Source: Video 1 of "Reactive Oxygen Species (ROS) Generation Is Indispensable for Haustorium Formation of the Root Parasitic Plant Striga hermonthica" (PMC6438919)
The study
The authors examine the roles of reactive oxygen species (ROS) and ROS-regulating enzymes in the parasite's response to host-derived haustorium-inducing factors. The haustorium is the invasive organ that Striga forms at the tip of its radicle. They use stains, scavengers, inhibitors and added enzymes.

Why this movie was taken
To follow a ROS probe over time in living tissue. Seeds germinated with strigol were mounted in a glass-bottom dish with 10 µM DMBQ (a haustorium-inducing factor) and 20 µM carboxy-H2DFFDA, and imaged immediately by confocal microscopy. Left: probe fluorescence (green), used to report hydrogen peroxide, though it can also react with other ROS. Right: the same field in DIC, showing seedling shape, including the radicle. One image every 30 min for about 24 h; the printed clock is hours:minutes. No scale bar is visible. A companion movie has no DMBQ.

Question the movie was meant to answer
Does the probe signal change during DMBQ treatment, when and where, and how does this relate in time to any change in radicle shape?

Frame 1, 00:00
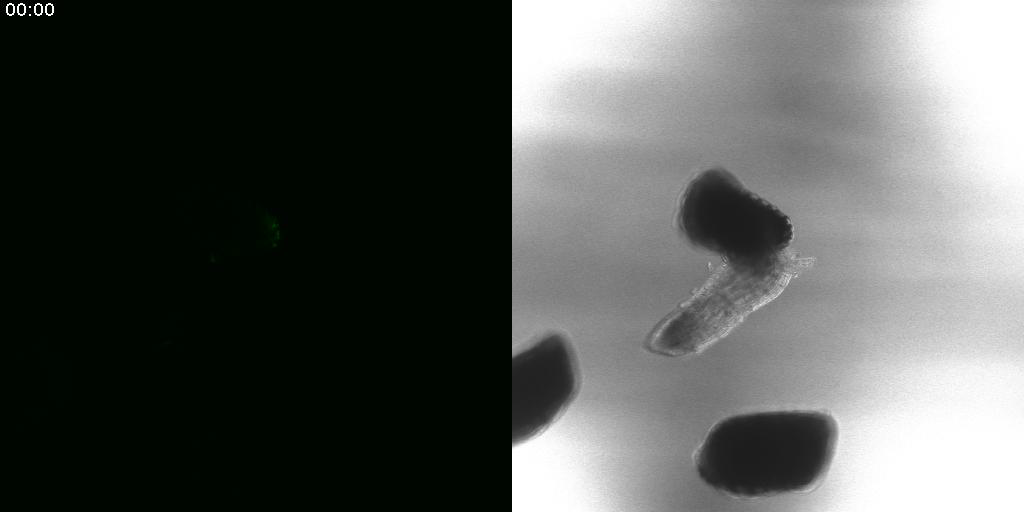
A Striga seedling has just met DMBQ, a quinone that stands in for host-derived signals, and its radicle still has the form of a root that is not yet committed to parasitism. The short radicle emerges from its dark seed coat and tapers to a smooth, rounded tip, with no swelling or hairs there; a few projections occur at its base, beside the seed, and one small bump interrupts the seed-side flank. The two other seeds in view show no radicle.

The seed's reserves are tiny, so the seedling must reach a host soon. In earlier work, DMBQ swells the Striga root tip and covers it with haustorial hairs within a day (PMC5597120, PMC9767415). Peroxide made by NADPH oxidases and used by peroxidases is a candidate link between quinone and response (PMC6726735).

Carboxy-H2DFFDA enters cells, is trapped by esterases, and fluoresces once oxidised, so its signal tends to accumulate and depends on uptake as well as ROS. Now the radicle is almost dark, with faint specks at the seed edge near its base. The untreated seedling of the companion movie also has a signal along its seed coat, so this is probably coat autofluorescence or coat-bound probe, not a reply to DMBQ. Because the probe was only just added, the dark radicle may reflect incomplete loading and does not prove low ROS.

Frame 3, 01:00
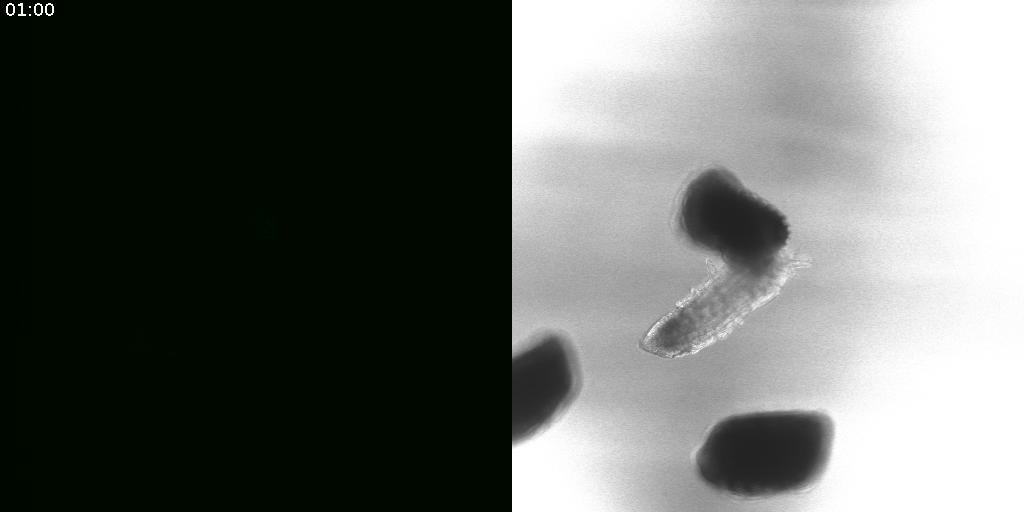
The seedling keeps the form of a root during its first hour with DMBQ, but its epidermis may already be starting to grow outward. The tip stays tapered, with no swelling or hairs near it, and moves only marginally farther from the seed. Along the middle of the radicle, the small bump on the seed-side flank persists, and low projections become visible on the opposite flank between 00:30 and 01:00. The first change in that flank came with a change of focal plane, but the second half hour did not, so some of these are probably epidermal cells beginning to bulge. They may equally be ordinary young root hairs that were starting anyway.

The probe reports no rise in ROS in the radicle. The specks at the seed edge fall to near background by 00:30, probably through defocus or bleaching. The continuing darkness argues against a large, immediate intracellular burst. It cannot exclude a small or apoplastic one, because loading and de-esterification may still be limiting. Quinone perception and gene induction could already be under way, since neither would be visible here; in other work, DMBQ changes Striga gene expression within 1 to 3 hours (PMC9767415).

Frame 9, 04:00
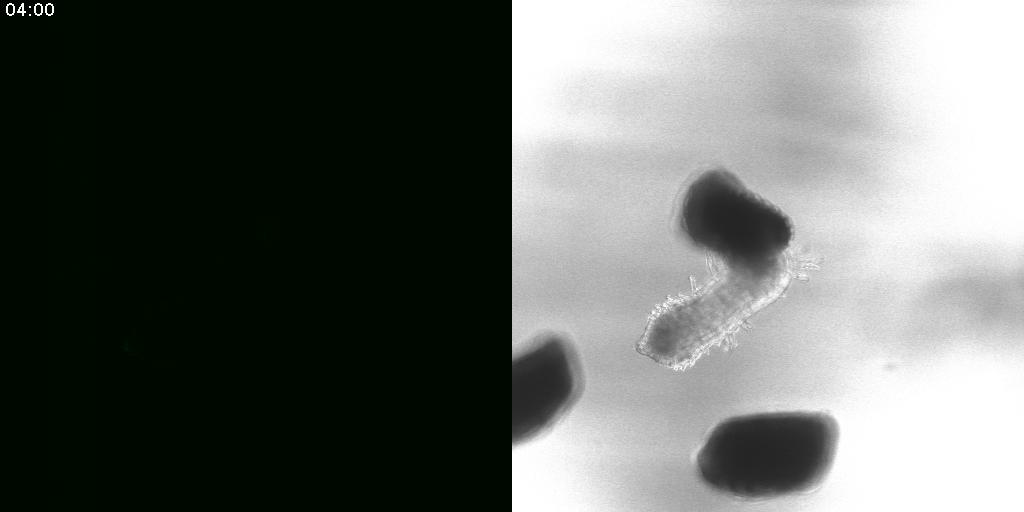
The radicle is switching from growing forward to building a prehaustorium. Its tip has advanced by only about a fifth of the radicle's width since 00:00 and has almost stopped by 03:30, whereas the untreated radicle in the companion movie lengthened by about its own width in the same four hours. The zone just behind the tip widens, turning the taper blunt by 04:00, probably because cortical cells expand radially instead of lengthening. Epidermal cells also grow outward: the mid-flank projections become short fingers by about 02:00, and a denser fringe of bulges appears nearer the tip between 03:30 and 04:00. These are probably young haustorial hairs, which in other work help hold the parasite to a host root.

A weak probe spot appears at the extreme apex at 03:30 and is slightly clearer at 04:00, about twice background, while the swelling tissue and hairs stay dark. A similar spot appears at the untreated tip at the same time, so it is probably not a response to DMBQ. Shape change therefore begins before any probe signal in the cells that are changing. That argues against a large intracellular oxidant build-up as a prerequisite, but low-level or apoplastic ROS could still act unseen.

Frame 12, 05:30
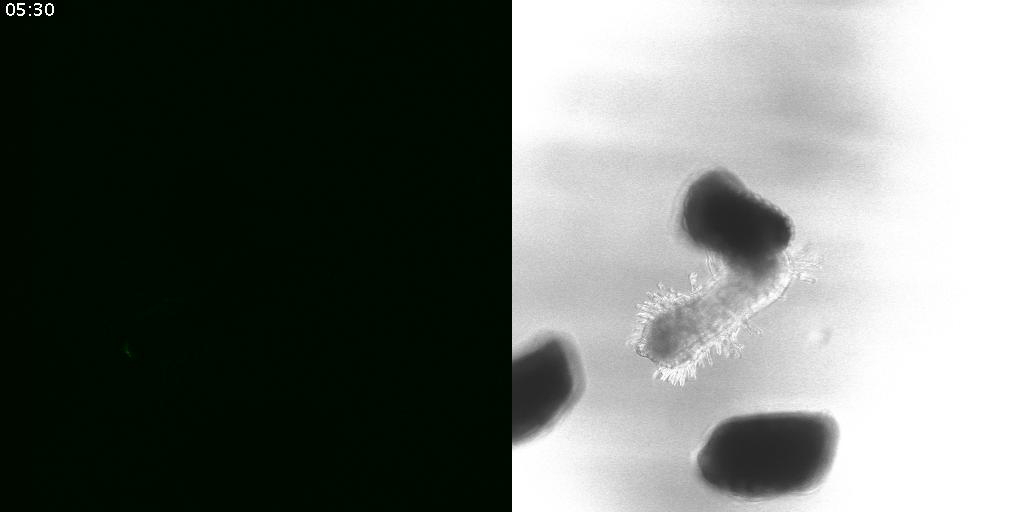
The young haustorial hairs are now elongating. The bulges present at 04:00 lengthen steadily into separate fingers that ring the swollen zone by 05:30. The extreme apex stays hairless and barely advances, so growth has been redirected outward into single epidermal cells. Outgrowth is densest behind the tip, but it is not confined to young tissue: beside the seed, a stub that was very short at 00:00 has become a finger, although the longer projections there have gained little.

The probe spot at the apex brightens at every time point, from about twice background at 04:00 to about five times at 05:30. A few cells at the tip surface, perhaps root cap, may be accumulating oxidised probe, although better dye uptake or damaged cells could look the same. The untreated tip in the companion movie carried such a spot too, brightest at 04:00, so this one need not report the response to DMBQ. The hairs themselves stay dark. In Arabidopsis, the NADPH oxidase RBOHC supports root-hair initiation and tip growth (PMC12329188); any such ROS here are below detection or outside the probe's compartment. Signal in the growing hairs still lags behind their change of shape.

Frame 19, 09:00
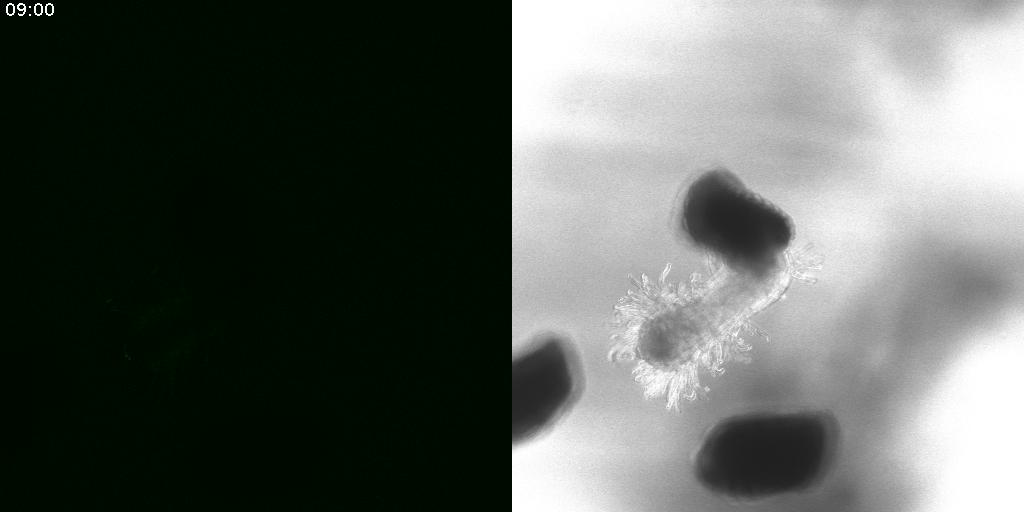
The Striga radicle is covering its swollen tip with haustorial hairs. The short fingers of 05:30 grow into a dense brush, fastest before 08:00. Elongation then slows but has not stopped: single hairs that can be followed still gain length between 08:00 and 09:00. Hairs also surround and partly overlap the blunt apex, which has not advanced. Each hair is one epidermal cell, probably extended by turgor and local wall delivery. In other work these hairs adhere to host roots, so the parasite is gaining a larger attachment surface. Without a host this remains a prehaustorium, because maturation follows attachment (PMC6726735).

The apical probe spot brightens until 06:30, then fades to less than half that strength by 09:00. DMBQ lowers a related probe's signal at Striga asiatica tips (PMC5597120), but the untreated tip here also lost its spot by about 06:30, so this pulse looks like a trait of the tip or of loading. A faint diffuse signal appears from about 07:30 as two bands along the flanks of the swollen zone, with the middle at background. It strengthens slowly, and the first weak streaks show in a few hairs by 09:00. Oxidised probe may be starting to accumulate in outer cells while hairs are still extending, though slow dye penetration or rising autofluorescence could explain it.

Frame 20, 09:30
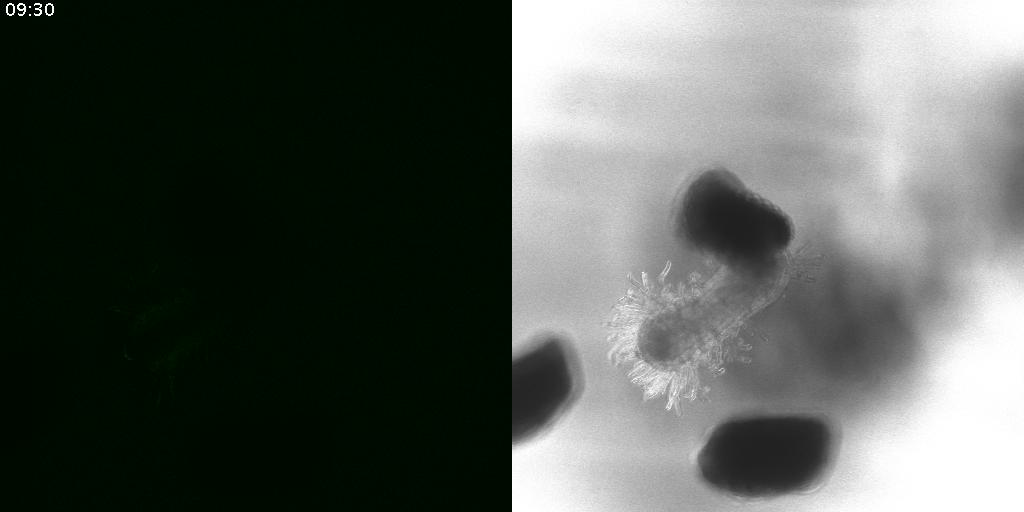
The prehaustorium is close to its full external form, and the last hair growth is now slow. In this half hour the tracked hairs gain only a little length, much less than in earlier half hours, and the blunt apex stays in place. The hairs beside the seed lose contrast only because an out-of-focus shadow dims the transmitted light, so they have not collapsed.

The faint probe signal persists as two bands along the flanks of the swollen tissue and is slightly stronger than at 09:00, more than the small brightening of the medium. Weak streaks now recur in several hairs on both sides, and the apical spot remains faint. The recurrence of the bands in the same tissue since about 07:30 makes random noise unlikely. If this is oxidised probe, it is accumulating slowly in outer cells as outgrowth slows, so oxidant production could be continuing there. Slow loading or autofluorescence remains possible, and the step is small.

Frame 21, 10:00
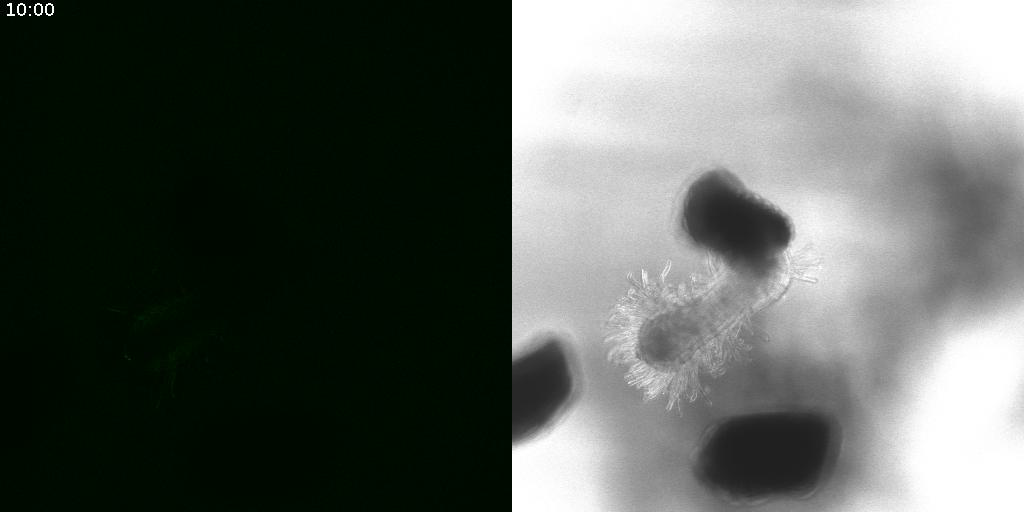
The prehaustorium holds its shape over this half hour, so the fast phase of outgrowth is finished. Most hairs around the swollen zone keep their length, though one isolated hair on the seed-side flank may still be extending slightly. The blunt apex does not advance and the flanks do not widen measurably. The hairs beside the seed are sharply visible again at about their former length now that the shadow has drifted off them, which confirms that they had not collapsed.

The probe signal stays very faint. It still lies along the two flanks of the swollen tissue, where its small gain is matched by a similar gain in the surrounding medium, so the cells show no separate rise here. The streaks seen in a few hairs at 09:30 recur in the same places and are a little clearer. Some hairs may therefore be starting to hold oxidised probe, which would fit ROS production in epidermal cells that have largely grown out. The streaks remain weak, however, and autofluorescent hair walls could look the same.

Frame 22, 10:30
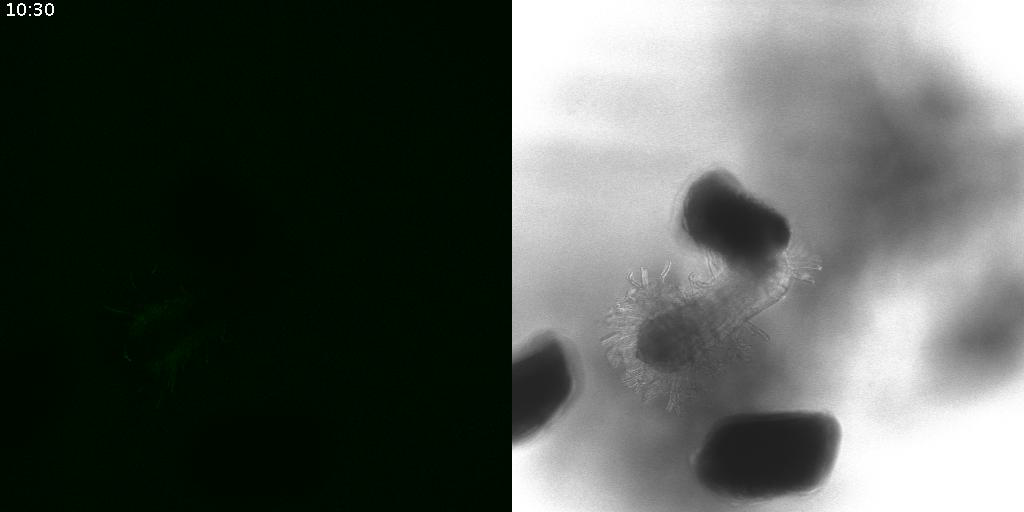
The prehaustorium keeps its form, while outer cells of its swollen part are gaining a little oxidised probe. The signal along both flanks is slightly stronger than at 10:00 although the medium has hardly brightened, and the middle between the bands stays dim. This layout has been present since the signal first appeared, and it would fit outer cortical or epidermal cells holding more oxidised probe than the core. Poor dye penetration or light loss in the thick centre could produce it too; the middle is now no brighter than the medium outside.

The thin streaks among the hairs recur in nearly the same places, so they are real structures, either a few hairs with oxidised probe or autofluorescent walls. Most hairs remain dark.

The focal plane has shifted: different hairs are sharp and the swollen tip looks darker and rounder, so that rounding cannot be taken at face value. The gain in signal is small, but it continues the slow increase in the same tissue, and it comes as hair outgrowth is ending.

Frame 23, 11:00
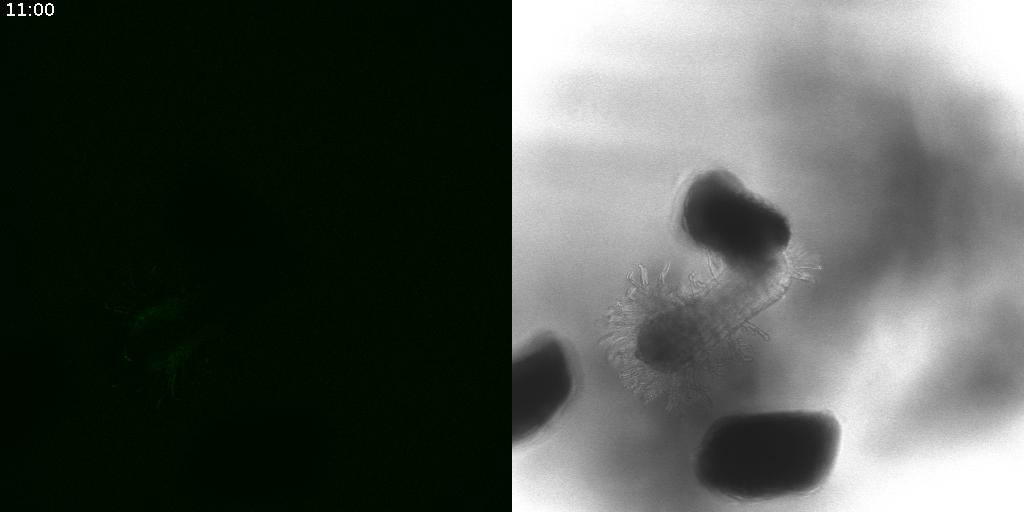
The prehaustorium is nearly in a steady state. Most hairs keep their number and length, the blunt apex does not advance, and the older hairs beside the seed are unchanged. One isolated hair on the seed-side flank still seems to lengthen a little, although focus has moved again. DMBQ-driven shape change is therefore largely, but perhaps not entirely, complete.

The faint probe signal keeps its two-flank pattern behind the apex, with the middle still dim. On the seed-side flank it gains slightly again, by more than the medium, while the opposite flank is almost unchanged. A few streaks among the hairs also recur, and a small point of signal appears among the outer hairs beyond the apex. Outer cells may therefore be adding a little oxidised probe each half hour rather than holding a constant amount. The steps are too small to trust singly, but a constant autofluorescence from walls would not explain a repeated gain in the same direction.

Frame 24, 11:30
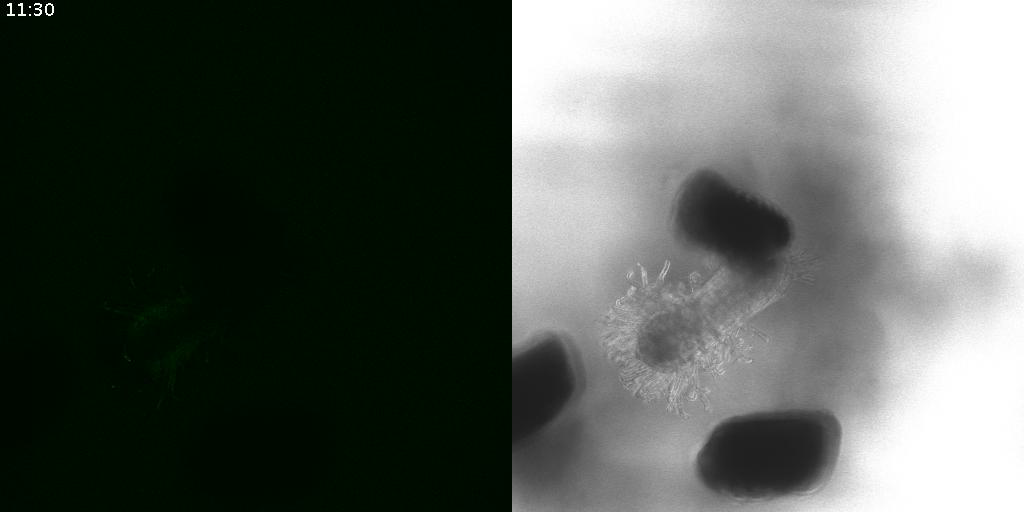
The prehaustorium has almost finished its visible outgrowth. The blunt apex stays where it was, and the hairs around the swollen zone keep about the same length apart from the one late isolated hair, which now reaches about as far as its neighbour. Hairs look crisper and more numerous because the focal plane passes through more of them, while the hairs beside the seed blur without shortening.

The probe signal along both flanks is again slightly stronger than at 11:00, by more than the medium, and the middle stays dim. Together with the preceding steps this amounts to a slow, steady increase in the outer tissue, which has carried on through several changes of focus. Thin streaks among the hairs persist and are easier to follow as those hairs come into focus, and the small point beyond the apex recurs brighter. This supports their origin in hairs. A slow accumulation of oxidised probe now explains the series better than fixed wall autofluorescence, though gradual dye loading would rise in the same way.

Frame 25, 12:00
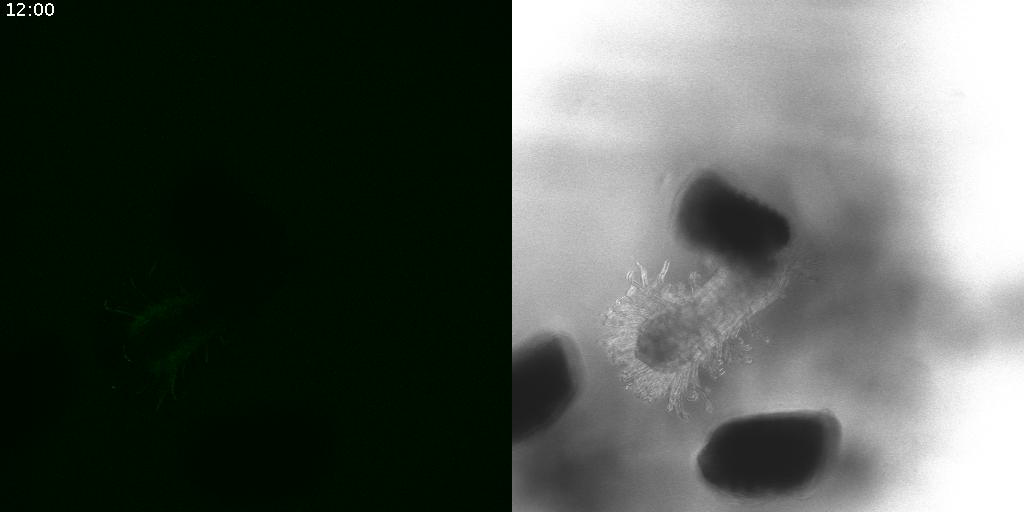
The prehaustorium keeps its form, and its hairs and outer cells hold slightly more oxidised probe. The blunt apex stays put, and the hairs that remain in focus have stopped lengthening or nearly so, including the late isolated one. The focal plane has shifted again, so the fading of hairs beside the seed and the altered fringe below the tip do not mean hair loss or growth.

The probe signal along the flanks is about as strong as at 11:30, with at most a small gain that the medium shares. It lies in the same two bands, as it has since it appeared, so the pattern belongs to the tissue even though focus affects how distinct it looks. Streaks among the hairs beside the apex and on the flank nearer the seed are a little clearer, perhaps because ROS are oxidising probe in hairs that have finished growing. Taken over the past two hours the flank signal has risen steadily, so a slow rise is now reasonably supported, but at this strength dye loading could still set its pace.

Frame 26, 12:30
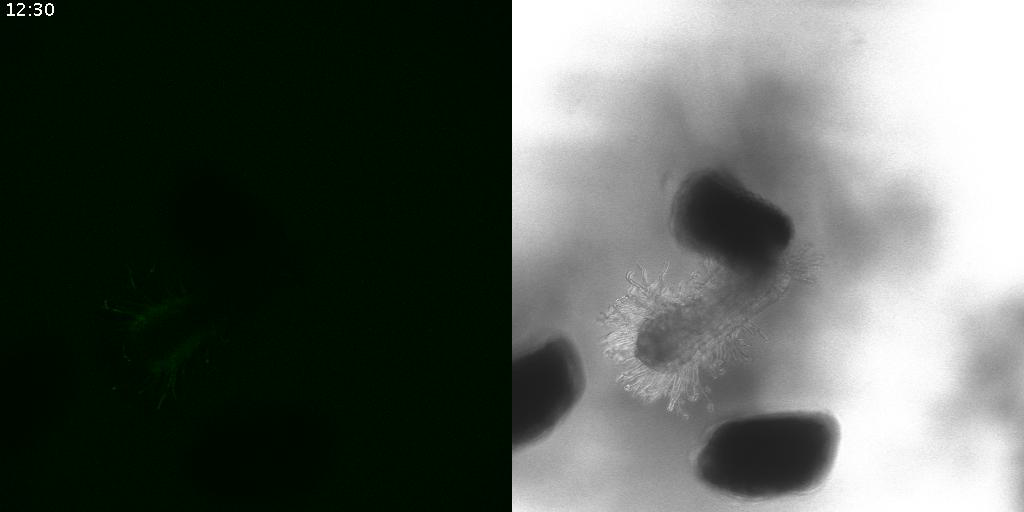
The prehaustorium keeps its finished form, with its blunt apex in place and no measurable lengthening of its hairs. The hairs beside the seed are visible again at about their earlier length, confirming that their fading at 12:00 was a matter of focus.

Some haustorial hairs now show the probe more distinctly: streaks already present around the tip are clearer, especially in the hairs on the flank nearer the seed, and small bright points mark some of their outer parts. These cells may be slowly accumulating oxidised probe after they have stopped elongating, which would fit continuing ROS production in fully grown hairs. The two flank bands behind the apex gain only slightly, with a dim middle, so the increase is mainly in hairs. Because more hairs are also in sharp focus, it could still be partly optical.

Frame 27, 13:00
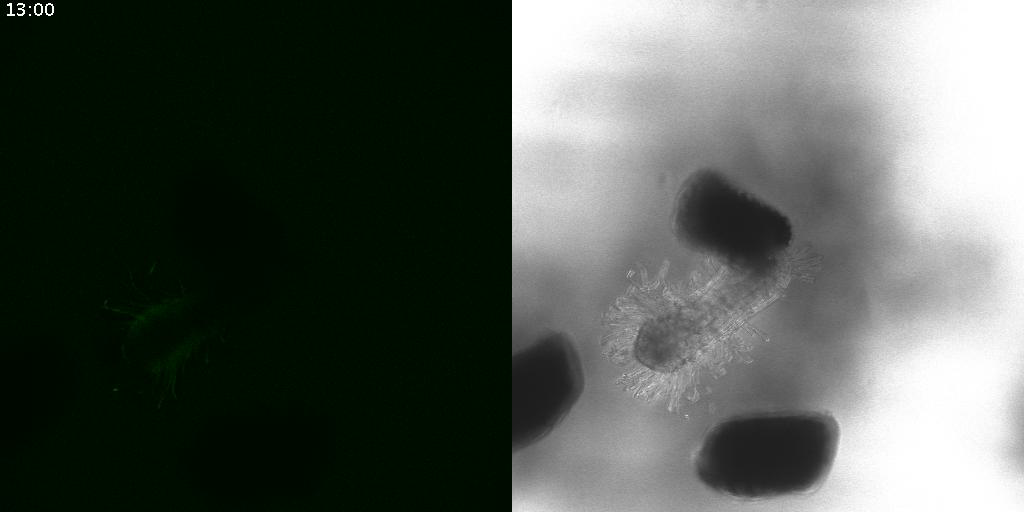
The prehaustorium holds its form, while both its outer tissue and several hairs gain probe signal. The blunt apex has not advanced, and neither the haustorial hairs nor those beside the seed lengthen measurably. The radicle flanks and some hair ends look crisper because the focal plane has moved, while the shifting grey areas are out-of-focus shadows outside the seedling.

The two bands along the flanks brighten by about a tenth in this half hour while the medium hardly changes, one of the larger steps so far. Streaks recur in the hairs on both flanks and beside the apex. One of two isolated hairs on the seed-side flank is clearly brighter, while its neighbour is weaker, probably because focus has moved off it. The small point among the outer hairs beyond the apex also brightens and looks like a single hair tip. Most hairs remain dark, so oxidation is uneven between cells, unless dye uptake or retention differs. The sharper focus may have helped, but it would not brighten the broad flank bands as readily.

